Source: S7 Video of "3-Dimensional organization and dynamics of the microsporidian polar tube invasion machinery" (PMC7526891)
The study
The authors examine spores of microsporidia, single-celled intracellular parasites. Each spore holds a long coiled polar tube, thought to carry the infectious contents into a host cell. They use electron microscopy of dormant spores and high-speed live imaging of three human-infecting species to study how the tube is packed and how it leaves the spore.

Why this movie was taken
It is one of the live recordings of single Anncaliia algerae spores germinating in vitro, with no host cell present. By the general methods, spores grown in Helicoverpa zea larvae were mixed with germination buffer (glycine-NaOH pH 9.0, KCl), placed on a poly-L-lysine-coated slide and filmed at 30°C with a 60x phase-contrast objective. No stain or fluorescent marker is described for these recordings; grey levels are phase contrast. Single panel. The printed clock runs from 0.059 to 1.062 s in the usable frames; steps of about 59 ms are inferred from it. Scale bar 10 µm.

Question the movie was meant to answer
What happens to the spore and its polar tube over the recorded time, and how do the tube's length, shape and far end look?

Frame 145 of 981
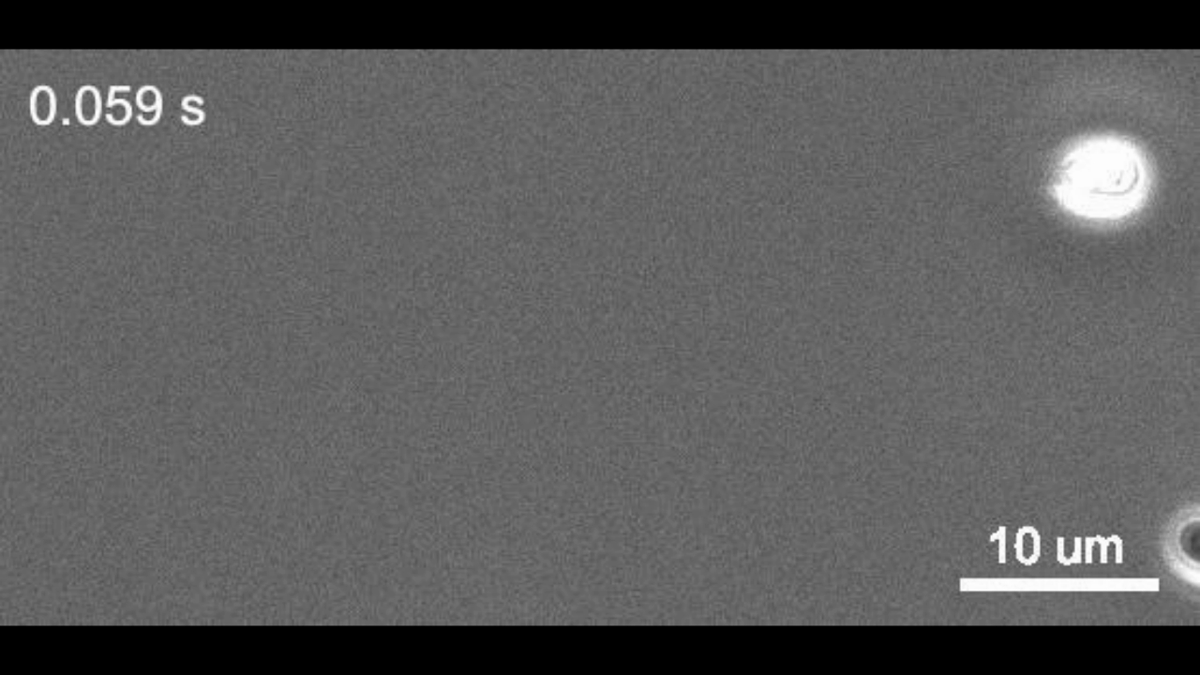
The system is a single dormant-type spore of *Anncaliia algerae*, a walled capsule about 5 µm long that is built to fire once. From other work, a rigid chitin- and protein-containing wall encloses the sporoplasm (the infectious cell, with its nuclei), a posterior vacuole, the membrane-rich polaroplast and a polar tube. The tube is anchored at the spore's apex and wound in coils toward the rear. In the usual model, a germination trigger raises internal osmotic pressure, the wall gives way at its thin apex, and the tube shoots out, probably by turning inside out, to many times the spore's length (PMC10381864). The sporoplasm then travels through it. Here alkaline, potassium-containing buffer supplies the trigger and there is no host cell. The authors' opening title calls this an incomplete germination event, so the movie tests how far a spore gets when the process falls short: how fast and how far the tube extends, along what path, and whether its far end delivers anything.

At 0.059 s the spore is still loaded, or at the very brink of firing. It remains strongly refractile, consistent with dense, retained contents, and no tube crosses the surrounding medium. A slight point on one end could be the apex beginning to give way or simply part of the spore's resting outline; one frame cannot separate these. The curved lines inside might be tube coils, though saturation makes this uncertain.

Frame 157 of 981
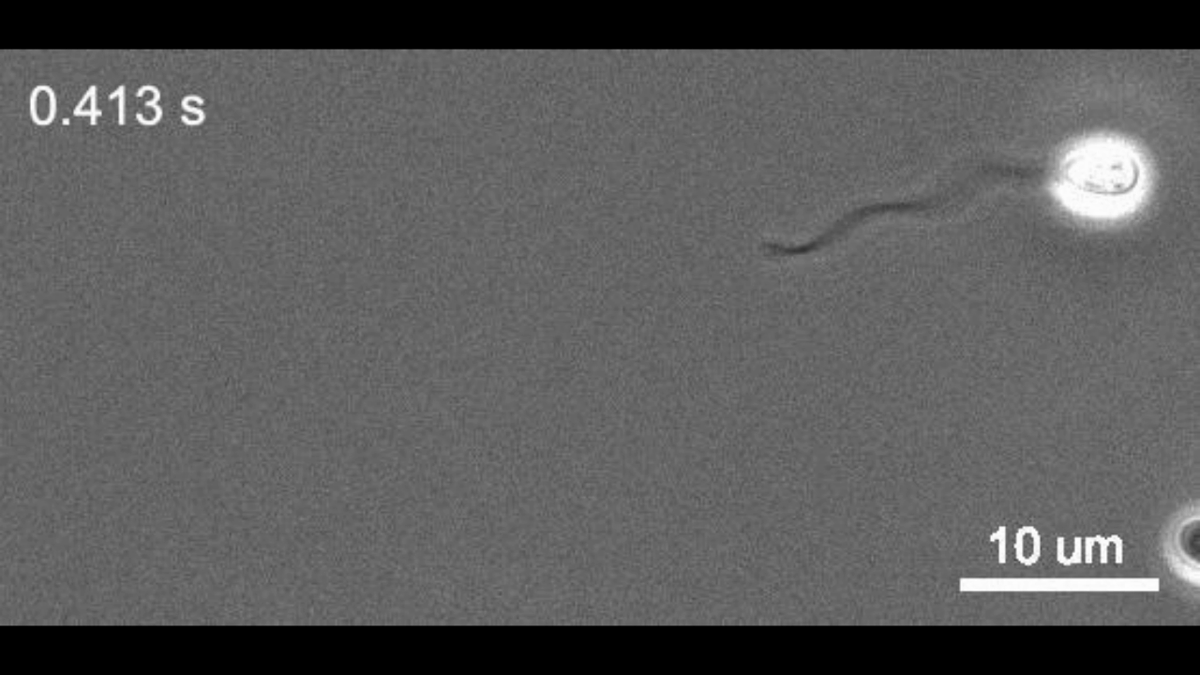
The spore has fired: its apical wall has given way and the polar tube is still extending. The tube first appears at 0.118 s, from the end that carried the slight point, so that end is the apex. It advances little at first, perhaps partly because it is out of focus, then reaches about 60–70 µm/s between 0.177 and 0.295 s and slows to roughly 35 µm/s. By 0.413 s it spans about 15 µm, some three spore lengths.

The bends already laid down stay in place while the far end moves on. A preformed rod pushed from its base would carry its bends outward, so this supports eversion, with new tube added at the tip. The slowing probably reflects falling pressure or rising friction along a longer tube.

The tip is narrow and slightly hooked, with no sporoplasm visible there. The spore stays bright and similar in size, so much of its cargo probably remains inside. Its internal lines have rearranged, perhaps as coils unwind, but saturation obscures them.

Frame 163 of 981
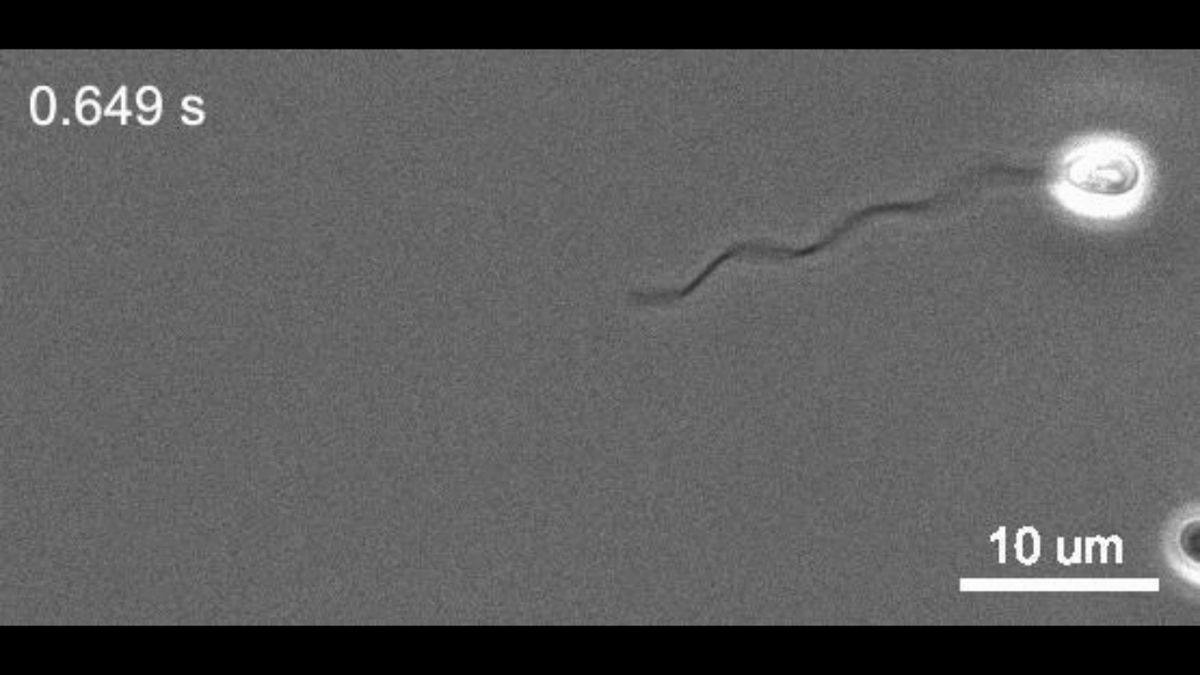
The polar tube is still firing, and its slowdown has eased: it gains about 7–8 µm in 0.236 s, an average of 30–35 µm/s, and now spans about 22 µm, four to five spore lengths. The apparent advance is uneven, small between 0.531 and 0.590 s and larger in the next step. Some of that may be the tip moving through the focal plane, since the newest tip is faint.

The older bends again stay where they were. The earlier hook became the next fixed bend and another has formed beyond it, as expected if the tube everts at its tip. The bends repeat every 7 µm or so. With focus varying along the tube, this suggests a shallow helical path, perhaps a legacy of coiled packing, though one focal plane cannot prove it.

Inside the spore, a greyer zone now lies toward the rear around a bright central patch. Coils unwinding or the posterior vacuole swelling could explain this, but neither is resolved. The spore has not visibly shrunk, and no sporoplasm appears at the tip.

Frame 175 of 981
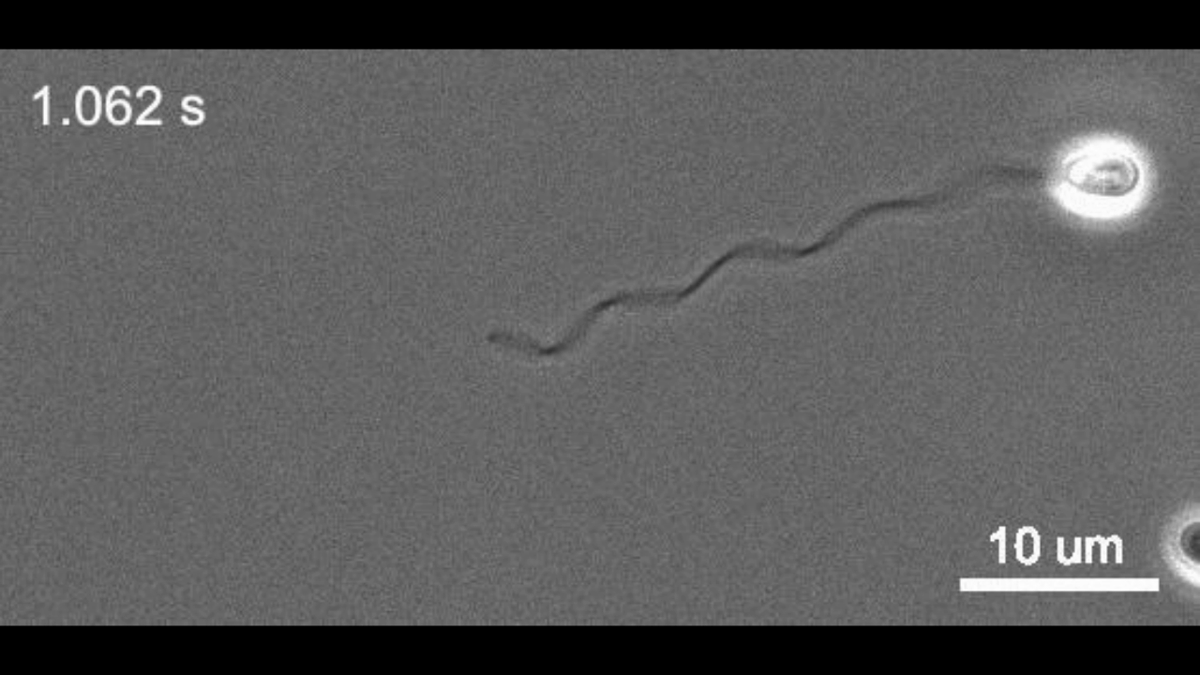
The polar tube is still extending, but more slowly: it gains about 8 µm in 0.413 s, roughly 20 µm/s, and now reaches about 30 µm, six spore lengths. Falling pressure and drag along a longer tube remain likely causes, but neither is measured here.

All the older bends hold their places while the tip lays down another crest and a trough, then turns again, keeping the repeat near 7 µm. This strengthens the case for tip eversion. The tip fades at 0.826 and 1.003 s, then that stretch darkens, which fits a helical path weaving through focus, although motion blur could contribute.

The spore's greyer zone has spread and the bright central patch has broken up, while the apical end stays bright and the wall keeps its outline. Contents leaving, coils unwinding or water entering could lower refractility this way. The tip remains narrow, with no sporoplasm visible, so extension is unfinished and cargo delivery unseen.

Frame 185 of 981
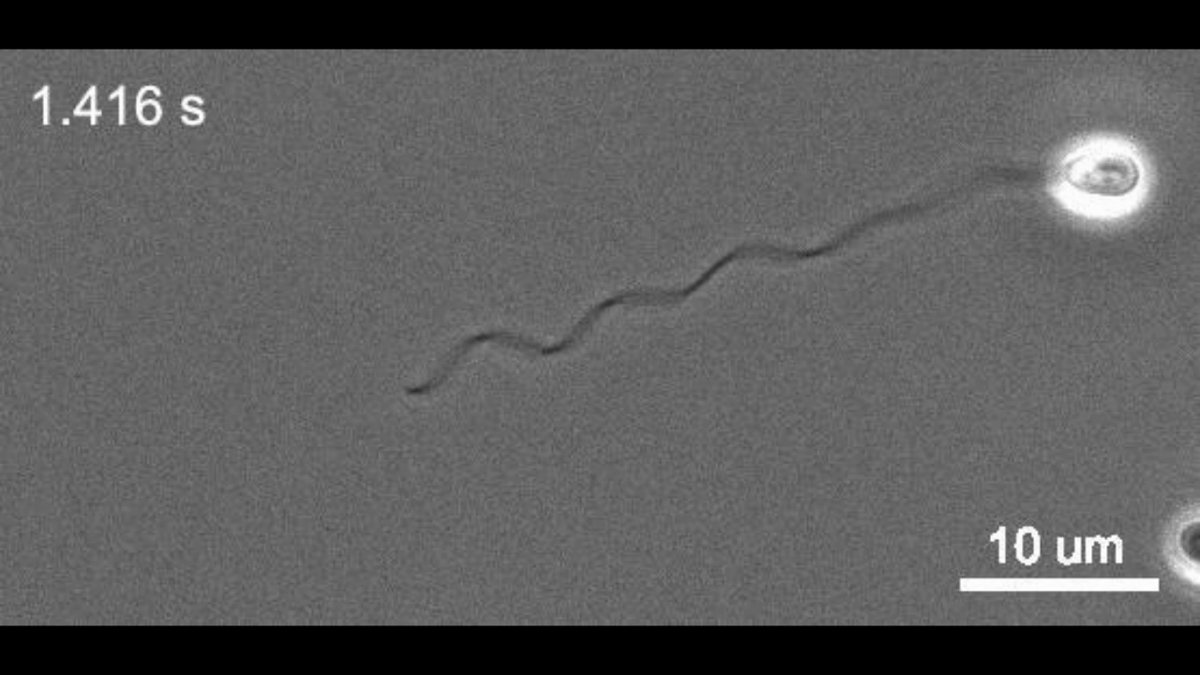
The polar tube is still everting but losing speed. Its tip advances about 5 µm in 0.354 s, roughly 14 µm/s, bringing the tube to about 35 µm, some seven spore lengths. Progress is uneven: slow at first, about 30 µm/s between 1.239 and 1.298 s, then about 10 µm/s. Some of that unevenness may be focus, since the tip is faint at 1.239 s. Falling pressure and longer-tube drag still fit the overall decline.

The distal bends keep their places while the tip completes another crest and starts to flatten into the next trough, so growth still looks tip-based. Nearer the spore, however, the tube straightens and blurs by 1.239 s, losing one crest. Laid-down bends are therefore not permanently fixed: this flexible stretch has probably relaxed, been tugged or shifted out of focus.

Inside the spore, a dark patch sharpens within the grey zone while the apical end stays bright, so contents are still rearranging. The outline has not visibly shrunk, and no sporoplasm shows at the narrow tip.

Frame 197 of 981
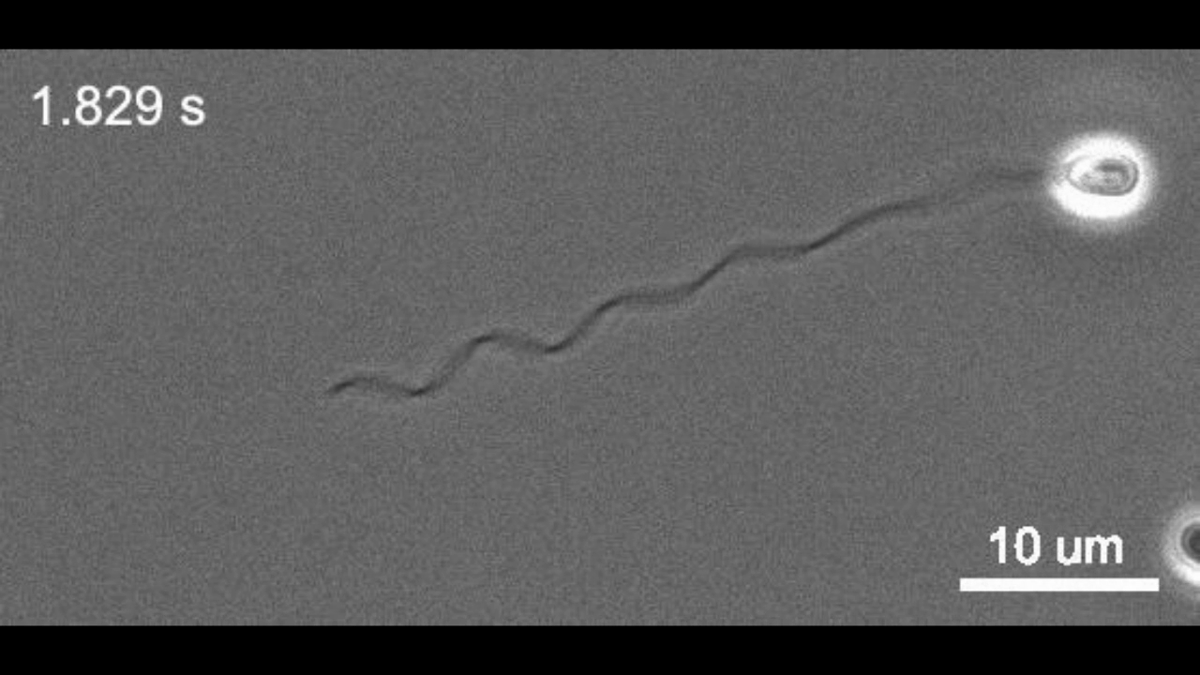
The polar tube is still everting, now at a slow crawl: its tip gains a little over 4 µm in 0.413 s, about 10 µm/s, bringing the tube to roughly 40 µm, near eight spore lengths. That matches the speed late in the previous interval and is several-fold below the early peak. The steady creep suggests a weakened drive still just exceeding resistance, though neither is measured.

The trough forming at the tip stays in place while new tube rises into another, shallower crest and turns down again. The repeat remains near 7 µm. The tip fades around 1.593–1.652 s and darkens again by 1.711 s, adding support for a helical path that weaves through focus. The tube beside the spore thins and pales, so this flexible stretch is probably shifting in depth.

Inside the spore, the bright spots within the grey zone merge into a more even grey, while the apical end stays bright. The contents are still rearranging, yet the wall holds its outline and no sporoplasm appears at the narrow tip.

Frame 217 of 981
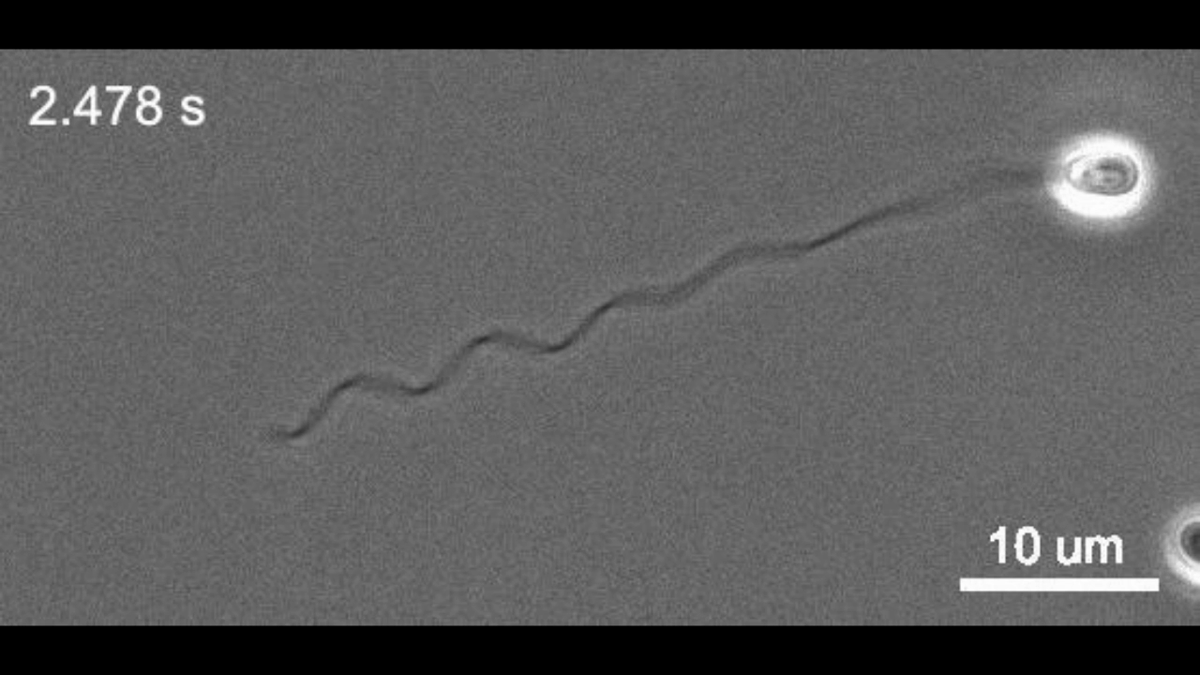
The polar tube is still everting but slowing further. Its tip adds only about 4 µm in 0.649 s, roughly 6 µm/s on average, down from about 10, so the tube now reaches about 44 µm, close to nine spore lengths. The steady creep has not lasted: the tip keeps near 10 µm/s until 2.065 s, slows to about 3–4 µm/s until 2.360 s, then gains almost another micrometre. A drive close to balancing resistance could produce such hesitation, although the faint newest tip makes short steps uncertain.

The last crest stays in place while new tube descends beyond it and turns into the next trough. The repeat is still near 7 µm, which again favours growth at the tip over pushing from the base. At the other end, the straightening that began beside the spore has reached the second bend, which is flatter and blurred. The oldest tube therefore loses its wave while the distal bends keep theirs, probably as slack near the spore is taken up or the tube settles.

Inside the spore, the grey zone appears to extend farther toward the apex, leaving a narrower bright apical area. Contents may be leaving or becoming diluted by water. The outline has not visibly shrunk, and no sporoplasm shows at the narrow tip.

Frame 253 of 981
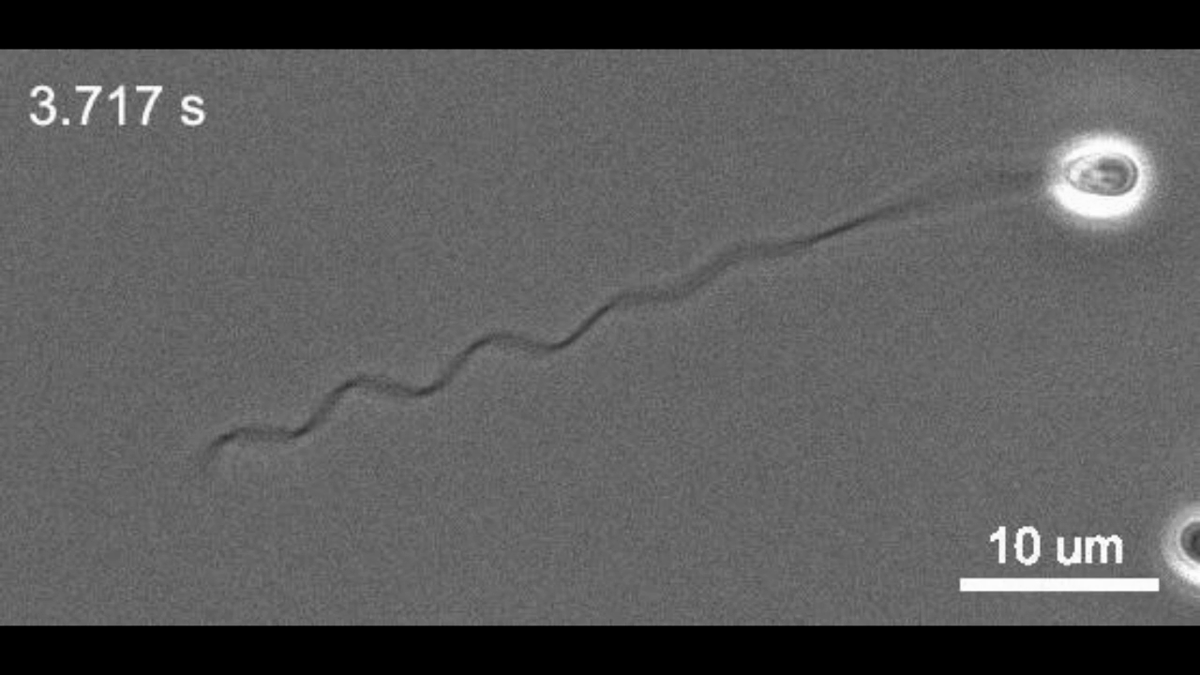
The polar tube has not stalled: it still everts, now in small, hesitant advances. Its tip adds about 4 µm in 1.239 s, just over 3 µm/s on average and about half the previous rate, bringing the tube to roughly 48 µm, nearly ten spore lengths. Most of the gain comes before 2.891 s; afterwards the tip barely moves for stretches, then gains under a micrometre at a time. A nearly spent drive repeatedly overcoming friction would fit, but so would a faint tip dipping through focus.

The last trough stays in place while new tube forms a low crest beyond it, then turns down again, keeping the repeat near 7 µm. The helical pattern therefore persists even at this low speed, so it probably reflects the tube's own structure rather than buckling from rapid ejection.

Inside the spore, the rear darkens into a more continuous patch and the bright apical material thins, consistent with contents leaving or being diluted. The wall keeps its outline, and no sporoplasm shows at the tip.

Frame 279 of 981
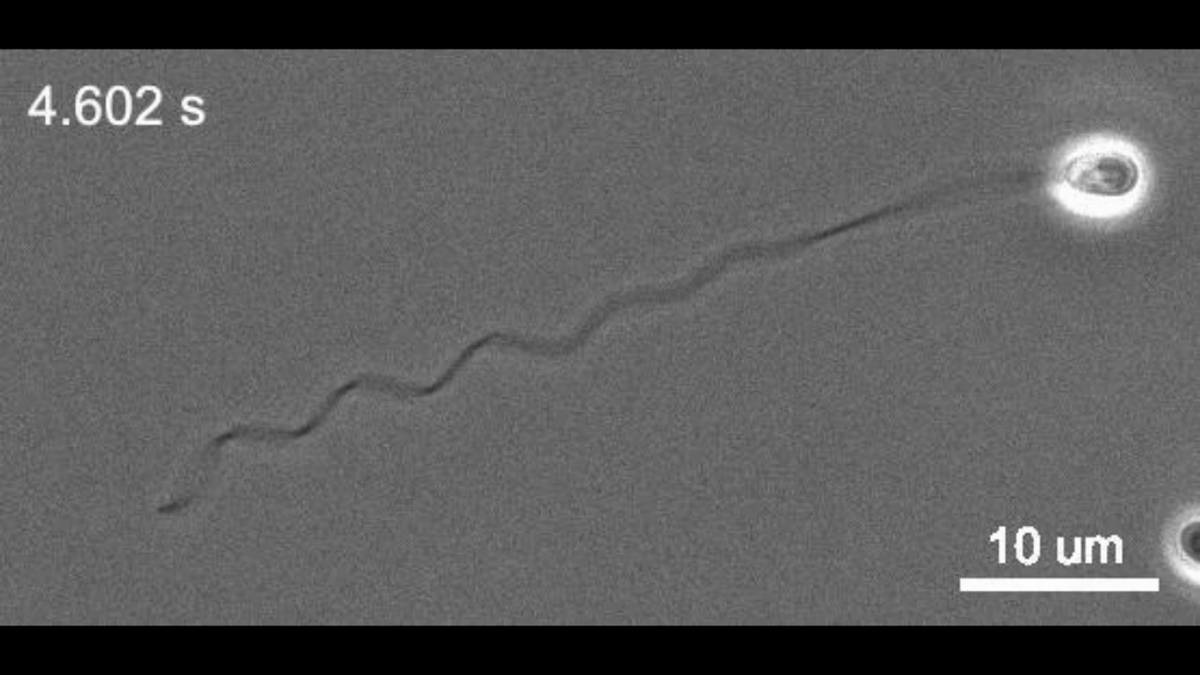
The polar tube is still everting and has kept the low average speed of the last interval rather than slowing further. Its tip adds close to 3 µm in 0.885 s, about 3 µm/s, bringing the tube to roughly 51 µm, ten spore lengths. The gain is front-loaded: about 5 µm/s until 4.130 s, then nearer 2 µm/s, as expected if the drive is almost spent.

The last crest stays in place while new tube descends steeply and turns into a trough, continuing the helical pattern. The tip looks darker and blunter from 4.248 s. That probably reflects tube returning to focus; nothing yet bulges from it as an emerging sporoplasm would.

Midway along, the tube blurs and looks broader by 4.602 s, while the stretch nearest the spore darkens. The flexible tube is probably shifting in depth. Passing cargo could also widen it, but no distinct body travels along it. The spore's interior shows only minor rearrangement, and its wall keeps its outline.

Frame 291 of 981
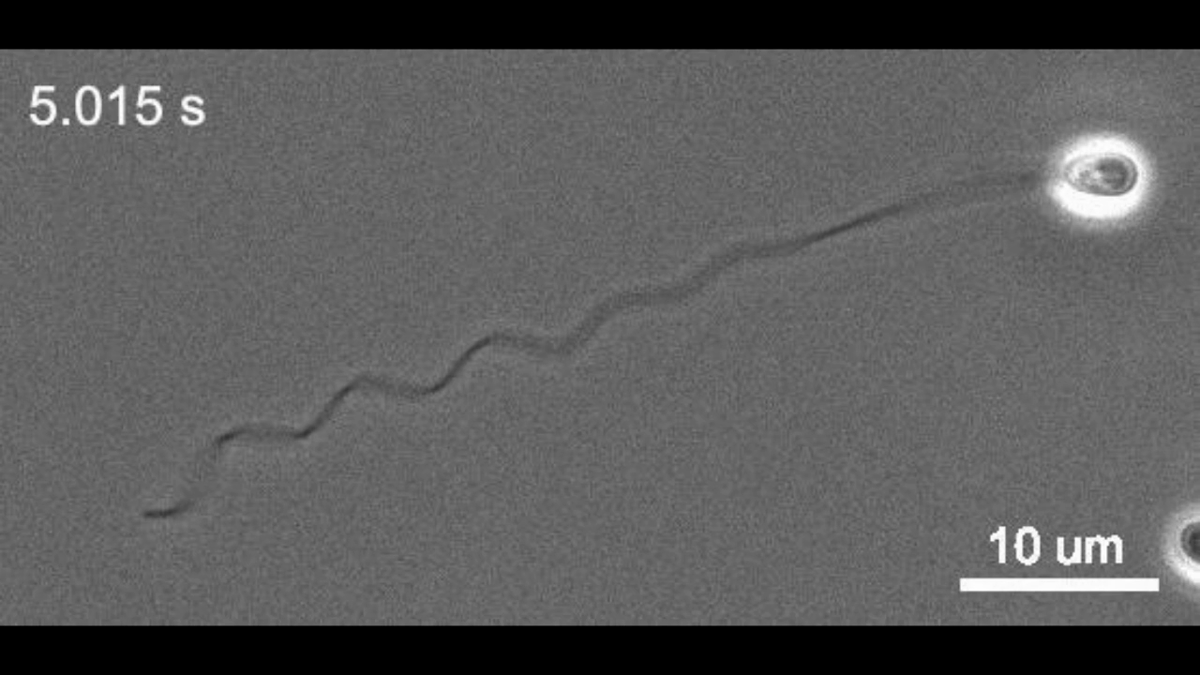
The polar tube is still everting at about 2 µm/s, the same slow rate as late in the previous interval. Its tip adds just under 1 µm in 0.413 s, in small, fairly even steps, so the tube is now close to 52 µm long, a little over ten spore lengths. The drive therefore still slightly exceeds resistance. New tube flattens out of the steep descent into the trough, while the distal bends behind it hold their places, which continues to favour growth at the tip.

Near the spore, the tube pales around 4.779 s and darkens again by 5.015 s, probably a flexible stretch drifting through focus. The middle remains blurred, with no distinct cargo moving along it.

Inside the spore, the dark rear area becomes rounder and bright flecks lie more toward the apex. An expanding posterior vacuole pushing contents forward could do this, but no vacuole membrane is resolved. The wall keeps its outline and the tip stays narrow, with no sporoplasm visible.

